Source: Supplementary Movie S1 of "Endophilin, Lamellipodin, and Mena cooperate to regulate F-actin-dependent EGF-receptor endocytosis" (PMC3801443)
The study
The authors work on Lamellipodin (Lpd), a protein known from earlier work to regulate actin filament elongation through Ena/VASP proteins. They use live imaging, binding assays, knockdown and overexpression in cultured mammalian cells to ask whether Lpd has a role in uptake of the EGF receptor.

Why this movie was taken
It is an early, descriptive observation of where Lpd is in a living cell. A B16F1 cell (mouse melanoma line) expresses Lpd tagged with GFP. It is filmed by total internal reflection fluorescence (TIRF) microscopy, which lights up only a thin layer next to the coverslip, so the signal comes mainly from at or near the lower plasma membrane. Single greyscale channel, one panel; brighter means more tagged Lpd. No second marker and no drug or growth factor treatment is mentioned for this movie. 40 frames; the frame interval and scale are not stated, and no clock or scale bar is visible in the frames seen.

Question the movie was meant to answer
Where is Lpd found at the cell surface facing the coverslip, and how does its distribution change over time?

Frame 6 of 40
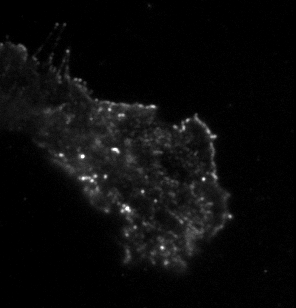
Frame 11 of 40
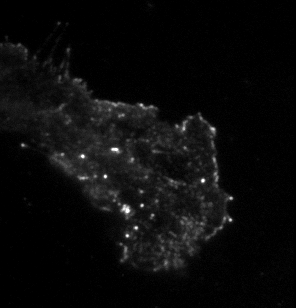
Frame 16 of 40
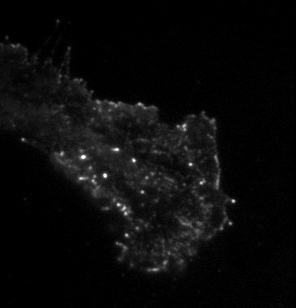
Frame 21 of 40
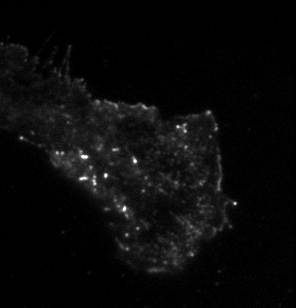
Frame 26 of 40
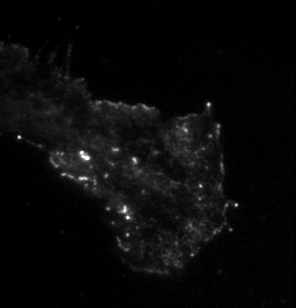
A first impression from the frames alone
Lpd dots that begin on the cell edge appear to be left behind as a fixed ventral cluster when the membrane advances past them. Seen: bright Lpd dots sit on the notch-facing edge of the upper corner in frames 6-15. The edge then fills out beyond them (about frames 16-23) and forms its own thin Lpd line. The dots stay at nearly the same position, become a small interior cluster, and Lpd is still present there at frame 40. The notes treat edge Lpd and ventral puncta as separate pools; here one seems to become the other. Established: MRL-family proteins, which include Lpd, can bind talin, and nascent adhesions form near the edge and stay fixed as it moves on. Inference: some ventral puncta may be adhesion-related sites founded at the edge rather than endocytic sites. Alternatives are an endocytic hot spot founded at the edge, or fresh sites forming where the old ones disappeared.

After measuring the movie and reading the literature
Two edge protein dots stay as membrane advances
In one melanoma cell, two dots of the protein Lamellipodin that first sat at or just inside the cell edge stayed nearly in place as the edge moved past them, whereas most other edge dots moved with the edge, and the movie cannot show what the two dots are.

The tests that would name these dots, an adhesion marker, a clathrin or endophilin marker and a known frame interval, cannot be run on a single-label movie. The count that could be run goes against a general rule. In the upper and right edge of this one cell, 14 Lamellipodin dots that started at the edge were still present when their birthplace was overtaken; 11 stayed with the edge, 1 was between and 2 were left behind.

Those two are real. One sits in the notch from frame 1 and is followed to frame 40 as one track, moving 5.4 px, with one miss at frame 25, when the whole field loses focus. From frame 20 a new Lamellipodin line lies beyond it. That line brightens in place over two frames instead of sweeping past the dot, so membrane settling into the illuminated layer, or filling from the side, is nearly as likely as forward growth. The neighbouring dots hold their site but split, fade and regroup. The cluster is therefore only partly continuous.

The second dot is the better case. It appears in frame 12 next to a bright edge cluster that is sliding away, is detected in all 28 frames to frame 39, and goes from 6 to 17 px deep while the edge there moves outward by 6-7 px. It also slides 4 px inward, and at birth it is 1-2 px inside the edge line, less than the blur. Drift is about 1 px or less and no frames repeat. A bulk test agrees, 24 of 47 against 4%, but with overlapping counts and a fall to about 0.2 at longer lags. Only 2 of 47 long-lived interior dots began at the edge.

What holds the dots is inferred. A young adhesion is possible, since an Lamellipodin fragment occurs at nascent adhesions and integrin adhesions on filopodia are known to be overrun. A long-lived endocytic site is as likely, since about half the Lamellipodin spots in HeLa carry clathrin and Lamellipodin helps prime endocytosis at leading edges.

The paper describes edge and spots but, in the passages and figures examined, no passage from one to the other. The other two movies have no moving edge. What is left is a modest case: two dots in one cell. Imaging paxillin and clathrin with Lamellipodin at an advancing edge would decide between the readings.

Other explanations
(a) A long-lived clathrin or other endocytic site formed near the edge, about 40%, as likely as adhesion. For: 53% of Lpd spots carry clathrin in HeLa; Lpd takes part in endocytic patches prominent at the leading edge. Against: those patches last 5-15 s and the paper calls its spots rapidly disappearing, but durations cannot be compared without the interval. (b) At the notch, membrane settling into the TIRF layer or filling from the side, about 45% for A. For: between frames 18 and 20 the line brightens in place at y 116-118 (7 to 11 to 27 counts) and is not seen advancing past A; black level is clipped. Against: by frame 26 this line is sharp and bright like other edge line. At D it is unlikely (about 10%), since the edge moves outward in 1 px steps. (c) A new dot replacing an old one: likely in B/C, about 10% for A and D; chance occupancy is about 4-6%. (d) D formed just behind the edge and not on it, about 35%: it is 1-2 px inside the line at birth. (e) Invadopodium or aggregate, about 10%; Lpd is at invadopodia in breast cancer cells. (f) Drift, splice or repeated frames: excluded. Items b and d concern how the dots came to be inside, and can hold together with a or adhesion.

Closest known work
Nearest opened: PMC4543927 (keyword passages). Same: a fragment of Lpd (850-1250) at the leading edge, at nascent focal adhesions and in presumptive endocytic particles, in XTC cells, with rearward-flowing speckles. Differs: a fragment, another cell, and no single dot followed from edge to ventral spot in the passages read. What is left as new is only that two full-length Lpd dots can be followed across the passing edge. Also opened: PMC4167701, beta3-integrin filopodial adhesions overrun by the lamellipodium, same geometry, other protein; PMC4589889, RIAM and talin in nascent adhesions as the edge protrudes, and an MRL-integrin-talin complex at protrusion tips; PMC7319585, Lpd in 5-15 s endocytic priming; PMC5031503, Lpd at invadopodia; PMC10022686, Lpd at filopodium tips. Abstract only: PMC7239657. Could not be opened: PMC3840943, PMC6122583.

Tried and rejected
The general claim that edge dots are left behind: rejected by the per-dot count, 2 of 14. The steady-advance reading at the notch: not supported, since the line appears in place over frames 18-20. Single-peak tracking of B and C jumps between neighbours and was not used for identity. The first cell mask gave stepped depths and was replaced by a 40%-of-interior contour; that contour fails in the left margin and outside filopodia (negative depths), so the per-dot count uses only the upper and right edge. A left-margin candidate, (63,174) to (69,173), was dropped as it moved 6 px. Comparing lifetimes with Movie S3 was dropped because S1 has no stated interval.

